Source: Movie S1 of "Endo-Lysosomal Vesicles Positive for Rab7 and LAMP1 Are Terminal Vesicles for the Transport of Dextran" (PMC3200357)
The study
The authors use fluorescence microscopy and single particle tracking in cultured cells to compare three groups of endo-lysosomal vesicles (carrying Rab7, LAMP1, or both) and how they handle extracellular cargo.

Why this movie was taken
It is part of the live imaging of vesicle dynamics, and is the source of the snapshots in a main figure. The cells are most likely BS-C-1 monkey kidney epithelial cells (not restated for this movie), transiently expressing ECFP-Rab7 (blue, usually associated with late endosomes) and LAMP1-EYFP (green, usually associated with lysosomes). Overlap of the two looks cyan to whitish; the authors count a vesicle as double-labelled if both signals overlap and move together for at least 10 s. Single panel, a small cropped region, two-colour epi-fluorescence at 37°C, the colours recorded one after the other. Recording was at 0.5 frames per second (about 2 s per frame if no frames were dropped); playback is 7 frames per second. No clock or scale bar is visible in the frames supplied.

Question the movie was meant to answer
How do individual Rab7- and LAMP1-labelled vesicles move, and do they interact with other vesicles over time?

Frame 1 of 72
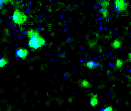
These cells sort and degrade internalised cargo in a population of endo-lysosomal vesicles that continually exchange membrane. Rab7, a small GTPase, cycles between cytosol and late endosomal membranes, where in its GTP-bound form it recruits effectors that link vesicles to dynein or kinesin and to the HOPS tethering complex. LAMP1 is a heavily glycosylated transmembrane protein of the lysosomal limiting membrane, so it can pass between vesicles only through membrane traffic, fusion or fission. From other work, late endosomes and lysosomes run along microtubules, meet, and fuse fully or transiently; the movie asks how individual carriers of each marker move and whether they interact.

At the start, the population is already mixed. The largest vesicles carry both proteins, including a group of neighbours in which one bright double-labelled body abuts a LAMP1-rich, Rab7-poor one; they may be docked, fusing, or merely closer than the resolution limit. Several smaller, separate vesicles carry LAMP1 with little detectable Rab7, probably lysosomes, while Rab7-only spots are few and faint, barely above background. Rab7 often sits to the same side of LAMP1, so sequential recording or channel misalignment is likelier than true membrane domains. Only shared movement will confirm which vesicles are really double-labelled.

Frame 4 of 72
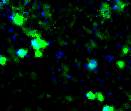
Over these roughly 6 s, LAMP1-rich vesicles make short, abrupt moves between pauses, and two of them meet. A LAMP1 vesicle with little Rab7 stays almost still for the first 2 s, then probably swings past its larger, weakly Rab7-positive neighbour, which also moves toward it. They end up side by side as two distinct bodies, so this is contact or close passage, not fusion. Identities across the jump rest on size and Rab7 content. Stop-and-go travel like this suggests intermittent motor engagement on microtubules, which are not labelled here.

In the bright cluster, a LAMP1-rich, Rab7-poor body appears between it and the adjacent double-labelled vesicle, then remains as a small knob on the cluster. It may have budded off, been hidden there already, or come in from out of focus.

The larger double-labelled vesicles mostly hold position with both markers still together, which is consistent with shared membrane but still short of the 10 s criterion.

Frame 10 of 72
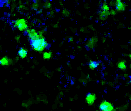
A small LAMP1-rich, Rab7-poor vesicle, seen earlier as a knob on the bright cluster, repeatedly approaches and leaves its double-labelled neighbour. It stays apposed for about 4 s, stands clearly apart one frame later, is back against the cluster for the next two frames, and separates again by the end. It keeps roughly its size and low Rab7 throughout, which argues against full fusion. Tethering with a back-and-forth pull by opposing motors, or brief "kiss-and-run" fusion, could both produce this; without a cargo or content marker they cannot be told apart.

The other pairing also breaks up: within 2 s the LAMP1 vesicle is no longer beside its partner. In the same 2 s the large double-labelled vesicle at the edge of the crop becomes nearly twice as large and stays so, as if the LAMP1 vesicle had joined or overlapped it. The large vesicle could instead have moved further into view while the small one left focus.

A larger LAMP1-rich vesicle drifts slowly toward the cluster. Several double-labelled vesicles have now kept both markers beyond 10 s, although they move too little to test co-movement strongly. Rab7 looks more spread over the cluster only in the last frame, too briefly to report recruitment.

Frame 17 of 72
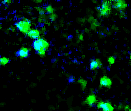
Two LAMP1 vesicles come in from the edge of the crop, converge, and then travel as one. They are clearly separate about 8 s into the interval, form a single elongated body 2 s later, and stay together through the next 4 s of a fast run toward the Rab7-rich vesicle. The run slows only slightly and has not paused by the end, although the body rounds up. Microtubule motors probably drive it; fusion, docking followed by joint transport, or one vesicle slipping back out of view would all look alike here. Rab7 overlaps this body clearly only in the last frame, as can happen when sequential recording displaces the two signals on a fast vesicle, so it need not be Rab7 recruitment.

The small LAMP1-rich vesicle reattaches to its double-labelled neighbour in the cluster and now stays. It is apart at first, touches after about 6 s, and remains a Rab7-poor lobe for the last 8 s or so. Keeping its outline argues for tethering or a narrow fusion neck over full merging, though an unresolved overlap would look the same.

Another LAMP1 vesicle swings against a large double-labelled one, stays beside it for about 6 s, then withdraws, returns and withdraws again without merging. A smaller one nears a Rab7-rich vesicle but stops short, so approach does not always lead to contact.

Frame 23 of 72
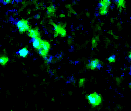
A large, mainly LAMP1-positive vesicle makes a sustained directed run of about 12 s, meeting a double-labelled vesicle on the way. It touches that vesicle within 2 s, overlaps it by 4 s and emerges on the far side by 6 s, continuing toward the cluster and slowing at the end. Its nearly steady pace and stretched shape suggest motor transport along a microtubule. The vesicle it met stays put and keeps both markers, so full fusion is unlikely; a brief kiss-and-run exchange or passage above or below it would both fit.

The pair that earlier approached and withdrew behaves differently: they press together at about 4 s, appear as one oval body at 6 s, and form a rounder one by the end, without separating for 6 s. This is the best fusion candidate so far, though tight docking or overlap remains possible.

A small, previously Rab7-poor LAMP1 vesicle now overlaps Rab7 signal, perhaps through recruitment or a passing carrier. The cluster's LAMP1-rich lobe persists.

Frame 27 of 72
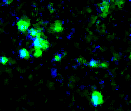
The cluster's LAMP1-rich lobe proves to be a mobile body that stays in contact with its partners. Within 2 s it hangs below the cluster by a thin neck, at 4 s it is almost free, and by 6-8 s it has shifted beneath the double-labelled vesicle as a round, Rab7-poor body. A tether or narrow membrane bridge would hold it this way, whereas complete fusion would not; a second vesicle replacing it cannot be excluded.

A small LAMP1 vesicle, still for 2 s, then probably runs toward the cluster with its largest step last, consistent with motors engaging. Rab7 flanks it on arrival, too briefly to show recruitment.

The small LAMP1 vesicle that overlapped Rab7 loses most of that overlap, so stable recruitment now looks unlikely. In the last 2 s it probably jumps to its stationary double-labelled neighbour, where a stretched LAMP1 body appears.

The large isolated body, apparently the earlier fusion candidate, stays single for 8 s more, strengthening that reading.

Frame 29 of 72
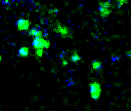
The double-labelled vesicle and the stretched LAMP1 body beside it make brief contact, then two vesicles are found apart. After 2 s they appear as one round, LAMP1-rich body with some Rab7, while a small, faint double-labelled spot lies to the cluster side. By 4 s that spot's position is near a larger double-labelled vesicle, and the body left behind has less Rab7 overlap. Transient fusion followed by fission could sort Rab7 membrane this way. The original vesicle could also simply have left as the LAMP1 vesicle took its place, or a different carrier may have come into focus.

The large fusion candidate travels toward this body with both markers together, good co-movement evidence for shared membrane. It lengthens along its path, probably from motor pull or blur, but two unresolved vesicles could also explain the shape, so fusion stays unproven.

The small LAMP1 vesicle that had run toward the cluster probably backs away, flanking Rab7 no longer tightly associated, as opposing motors could produce. The cluster's LAMP1 lobe stays attached.

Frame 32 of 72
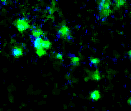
The fusion candidate comes apart, and much of its Rab7 signal disappears as it does so. Within 2 s its elongated body resolves into two vesicles, and the gap between them widens over the next 4 s as one continues toward the neighbouring vesicle while the other draws slightly back. The lagging vesicle is brighter and keeps Rab7 overlap; the leading one is LAMP1-rich, has almost no Rab7 and looks dimmer, perhaps because it carries less LAMP1 or leaves focus. Together they show less than half the Rab7 that the joint body carried over the previous 6 s, while double-labelled vesicles in and beside the cluster hold theirs. Rab7 may have come off the membrane or left on a carrier that is not resolved, but a change of focus is also possible. The separation weakens my earlier case for full fusion: two docked vesicles pulled apart by motors would fit, as would transient fusion followed by fission, and nothing here reports content mixing.

The cluster's LAMP1 lobe rounds up and nearly detaches at 4 s, then presses back at 6 s, again suggesting a tether or reversible docking. The double-labelled vesicle beside the cluster drifts away with both markers together, which supports shared membrane. The small LAMP1 vesicle probably jumps toward the cluster by 4 s, then backs off slightly; the Rab7 overlapping it at the end is too brief to show recruitment.

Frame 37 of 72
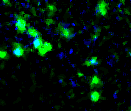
The cluster's LAMP1 lobe changes partners. It begins packed against the double-labelled vesicle and the second LAMP1-rich body, but by 6 s a gap opens beside the double-labelled one, and by 10 s the two LAMP1-rich bodies press into a bilobed shape. This fits reversible docking between lysosomes; two lobes remain, so full fusion is unproven.

A LAMP1 vesicle beside the cluster runs to the Rab7-rich vesicle above the separated pair, nears it by 2 s and can no longer be told apart from it by 4 s. At 10 s a Rab7-poor LAMP1 lobe shows again on the cluster-facing side, so the visitor probably docked or overlapped without losing its identity. A second small LAMP1 vesicle leaves the same space; one seen from 6 s drifts slowly toward the pair and may be the same.

The pair itself holds a nearly constant spacing. Its leading LAMP1 vesicle thins and dims at 4 s, then brightens again, so its lower brightness was at least partly focus or shape, not LAMP1 loss.

The LAMP1 vesicle that had stopped beside the cluster after its long run stretches abruptly at 2 s, without Rab7, dims by about half at 4 s and largely recovers by 10 s. Motor pulling could stretch it, and a change of focus would explain the dimming.

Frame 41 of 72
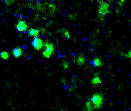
The Rab7-rich vesicle above the separated pair and its LAMP1 visitor behave as two carriers in reversible contact. A Rab7-poor LAMP1 lobe and the Rab7-rich partner lie side by side for 4 s, compact into one unresolved body at 6 s, and by 8 s a dimmer LAMP1 vesicle stands clearly apart toward the cluster. If it is the same lobe, it leaves with little Rab7, as kiss-and-run or docking followed by motor pulling would predict; brief overlap during passage would look similar.

The small LAMP1 vesicle that had drifted toward the pair reverses and moves toward the cluster, its largest step coming between 4 and 6 s, consistent with a switch in motor dominance. The pair itself reopens, and another LAMP1 body appears beside its lower member in the last 2 s. On the far side of the cluster, a mainly LAMP1-positive vesicle at the crop's edge and the double-labelled vesicle drift closer together.

The cluster's two LAMP1-rich bodies swivel together yet keep two lobes, supporting stable docking. Their Rab7 overlap fluctuates, so recruitment is not established.

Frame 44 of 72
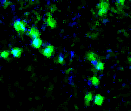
The two carriers that had separated now come back into contact, strengthening the case for reversible association. The dimmer, Rab7-poor LAMP1 vesicle pauses for 2 s, makes its largest step by 4 s while stretched along its path, and abuts its Rab7-rich partner by 6 s. Renewed motor engagement probably drove the return. Rab7 appears at their junction, but the offset between the two signals displaces the partner's Rab7 that way, so a Rab7-bearing tether site need not be invoked.

In the cluster, the two LAMP1-rich lobes compact into one rounded body over 6 s, weakening my earlier reading of stable docking. Fusion is possible, but so is one lobe swivelling over the other. A small vesicle with Rab7 beside or over it appears next to this body at 6 s; it may be the small LAMP1 vesicle that had been moving toward the cluster.

The LAMP1 vesicle that had waited beside the cluster since its long run, now small and dim, apparently accelerates away past the cluster after a 2 s pause, though a blurred body coming into focus near its endpoint makes its identity uncertain. On the far side, the mainly LAMP1-positive vesicle now touches the double-labelled one. Beside the lower member of the separated pair, the newly arrived LAMP1 body rounds up but stays distinct. Proximity alone does not cause fusion.

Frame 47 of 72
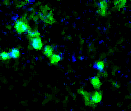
A LAMP1-rich body beside the lower vesicle of the separated pair appears to be drawn into a tubule, probably by motors pulling on its membrane. Within 2 s it reaches toward the upper member with a knob at its tip. At 4 s a small round LAMP1 body lies beside that member, with only a faint remnant where the tubule stood, and by 6 s a stretched body again adjoins the lower vesicle. Fission and rapid reattachment would fit, as would a tubule whose middle left focus, or a row of small vesicles too close to resolve. It has little Rab7, so Rab7-dependent pulling is not shown.

The Rab7-poor carrier above disappears against its Rab7-rich partner by 2 s. LAMP1 signal then bridges from the partner's far side to the upper pair member at 4 s, and is nearly gone at 6 s. Passage or kiss-and-run is possible.

At the cluster's edge, a small vesicle vanishes by 4 s, then the rounded body gives way to two lobes at 6 s, weakening my earlier suggestion of fusion there, though the second lobe may be the small vesicle returning.

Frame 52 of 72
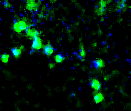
The two lobes at the cluster's edge come apart, so full fusion is unlikely and reversible docking is the better reading. They part within 2 s and stay as separate vesicles for the next 8 s. A small LAMP1 vesicle with little Rab7 appears beside the outer one as they part and stays nearby; it may have been pinched off, been hidden before, or come into focus. The inner vesicle keeps Rab7 overlap for about 8 s, so it may be recruiting Rab7, but the outer one's overlap still fluctuates.

The tubulated LAMP1 body beside the lower pair member frays, dims and is gone by 6 s. The neighbour does not visibly enlarge, so exit from focus or retraction is likelier than absorption. The pair itself closes up without merging. A thin, Rab7-poor LAMP1 strand curves between the upper member and the Rab7-rich carrier for several seconds, then disappears, as a transient tubule or small passing carrier would.

On the far side of the cluster, the double-labelled vesicle and its mainly LAMP1-positive neighbour, in contact until now, separate in the last 2 s, each intact. A stretched LAMP1 carrier flanked by Rab7 also sharpens between the groups; its origin is unclear.

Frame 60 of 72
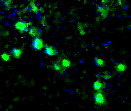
The vesicles that had parted at the cluster's edge keep separating, so their docking was reversible. The outer one creeps away over 16 s, with its largest step last and little Rab7 left at the end. Its small LAMP1-rich companion follows and briefly touches it at about 14 s, as a loose tether or a shared microtubule would allow. The inner vesicle stays behind with most of its Rab7 overlap, making stable double labelling likelier there.

Two carriers run meanwhile. The stretched LAMP1 carrier between the groups moves away for about 6 s, dims, pauses and then drifts partly back, probably because its motors disengage or reverse; the Rab7 that flanked it does not clearly follow. A second LAMP1 vesicle enters from the crop's edge, turns sharply before reaching the Rab7-rich carrier and runs past it, fastest at 8-10 s, when it is stretched or trails a thin tail, and then slows. Both look motor-driven.

In the apposed pair, the upper member distorts toward its partner at 10 s. The apparent sizes of both members rise and fall from frame to frame, so no net passage of membrane can be claimed.

Another LAMP1-rich, Rab7-poor vesicle comes in from the same edge near the end and nears the Rab7-rich carrier without contact.

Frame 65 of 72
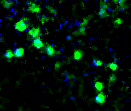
The outer vesicle that left the cluster's edge now speeds up and parts from its small companion, so a lasting tether between them is unlikely. It stays nearly still for 2 s, stretches along its path, then moves on toward the Rab7-rich carrier with its largest step last, as when motors engage after a pause. The dimmer companion stays behind. The inner vesicle also holds its place and keeps Rab7 overlap, now somewhat weaker, which bleaching, focus or some Rab7 release could explain.

On the far side of the cluster, the two vesicles that had separated close up again and touch in the last 2 s, still as two bodies, another case of reversible association. The outer one shows clearer Rab7 overlap only at the end, too briefly to show recruitment.

The LAMP1-rich vesicle near the Rab7-rich carrier keeps approaching, fastest at the end, but has not made contact. The LAMP1 carrier between the groups draws out into a long thin shape at 2 s and is shorter and curved by 6 s, perhaps membrane under motor pull. The apposed pair stays together as two bodies.

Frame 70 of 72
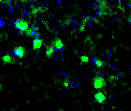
A LAMP1-rich vesicle probably makes a long directed run of about 8 s past carrier after carrier, as motors on a microtubule would drive it. The vesicle that was nearing the Rab7-rich carrier overlaps it by 2 s, when the joint body is about twice the carrier's size. At 4 s the carrier is small again and only one LAMP1 vesicle, the size of the outer one, lies beyond it. At 6 s a blurred body appears further on, slows, and lies against the inner vesicle by 10 s. The Rab7-rich carrier and a LAMP1 vesicle remain behind, so lasting fusion is unlikely; passage or kiss-and-run would both fit. Because the vesicle at 4 s is no larger than the outer one alone, its overlap with the runner is unconfirmed: the runner may have been out of focus then, or the outer vesicle may have run back while the newcomer took its place. Rab7 overlaps the moving body strongly at 8 s but lies beside it at 10 s, so recruitment is not shown.

On the cluster's far side, the touching pair parts by 6 s and stays apart, and the outer member again loses most Rab7 overlap. The small dim companion probably moves off alone. The apposed pair remains two bodies.

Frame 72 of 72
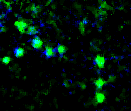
A LAMP1 vesicle and the Rab7-rich carrier come together, which fits the reversible association seen throughout. They remain separate for 2 s, then appear as one larger, elongated body at the carrier's position. Motors probably closed the gap, but the movie ends too soon to tell fusion from docking or overlap, and the LAMP1 vesicle could have left focus instead.

The vesicle that had come to rest against the inner one parts from it within 2 s, then holds still as a separate round body, so that contact was also transient. Rab7 lies between and around the two at the end, with no clear recruitment. In the apposed pair, the upper member narrows toward its partner at 2 s but both persist, so neither has absorbed the other. The lower member's Rab7 drops out only in the last frame, too briefly to call a loss.

Overall, these vesicles pause, run, meet and often separate with their identities apparently intact. Brief exchange through kiss-and-run is plausible, but this movie cannot show whether cargo passes between them.

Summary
Late endosomes and lysosomes move by motors on microtubules, and contacts between them allow docking, transient fusion or full fusion. Rab7 joins their membranes reversibly; LAMP1 stays in the membrane and needs membrane traffic to change vesicle. Over about 142 s, double-labelled vesicles near the cluster mostly held position, while mainly LAMP1-rich carriers alternated pauses with runs. Two LAMP1 vesicles converged at 26-28 s and apparently travelled on as one body, which passed a double-labelled vesicle during a run at 32-44 s. Another probably met several carriers at 128-138 s. Contacts were frequent and usually ended. Two vesicles looked like one body from about 40 s, travelled together, then resolved into two by 58 s, with a fall in Rab7 signal, and were clearly apart by 62 s. The cluster's LAMP1-rich lobe swung between partners, paired with another body by 72 s, and parted from it at 92-94 s. A LAMP1-rich tubule may have extended at 88 s. At the end, one LAMP1 vesicle and a Rab7-rich carrier appeared as a single body, with the outcome unresolved.

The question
Partly answered. The movie clearly shows stop-and-go movement: long rests, short jumps and directed runs (frames 17-23 and 55-58), with some reversals. Several double-labelled vesicles kept both markers together beyond 10 s; the moving fusion candidate (frames 27-29) and the vesicle drifting beside the cluster (frames 29-33) support true co-movement. Vesicles also repeatedly touched and separated (frames 4-10, 29-32, 37-44, 47-52, 70-72), so transient association is well supported. What the contacts do is unanswered: docking, kiss-and-run and passage at different depths look alike at this resolution and 2 s interval, and no cargo is labelled. With few Rab7-only vesicles, sequential channels and a constant offset between them, the movie cannot compare the three groups' motility.

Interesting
1. Rab7 signal falls abruptly where two vesicles part. Between frames 29 and 30 the joint body resolves into two, and their combined Rab7 drops to less than half, while double-labelled vesicles in and beside the cluster hold theirs. The lower member then stays near its reduced level until frame 71, and the upper one carries little. Rab7 may be released at separation, or leave on an unresolved carrier. Confidence is low to moderate, because a focus change could contribute. Simultaneous two-colour imaging with a GTP-locked Rab7 mutant would test it.

2. Cluster vesicles form a persistent row (frames 23, 52, 72), perhaps held on one microtubule or by tethers. The row is clear; its cause is a guess. Tubulin co-imaging, nocodazole and HOPS knockdown would separate these explanations.

3. A LAMP1-rich, Rab7-poor tubule may have formed between neighbours (frames 44-47), possibly a route for membrane exchange or lysosome reformation. Confidence is low, since a row of small vesicles could look the same. Faster volumetric imaging with a photoactivatable membrane marker and a luminal dye would show whether it connects vesicles and carries content.

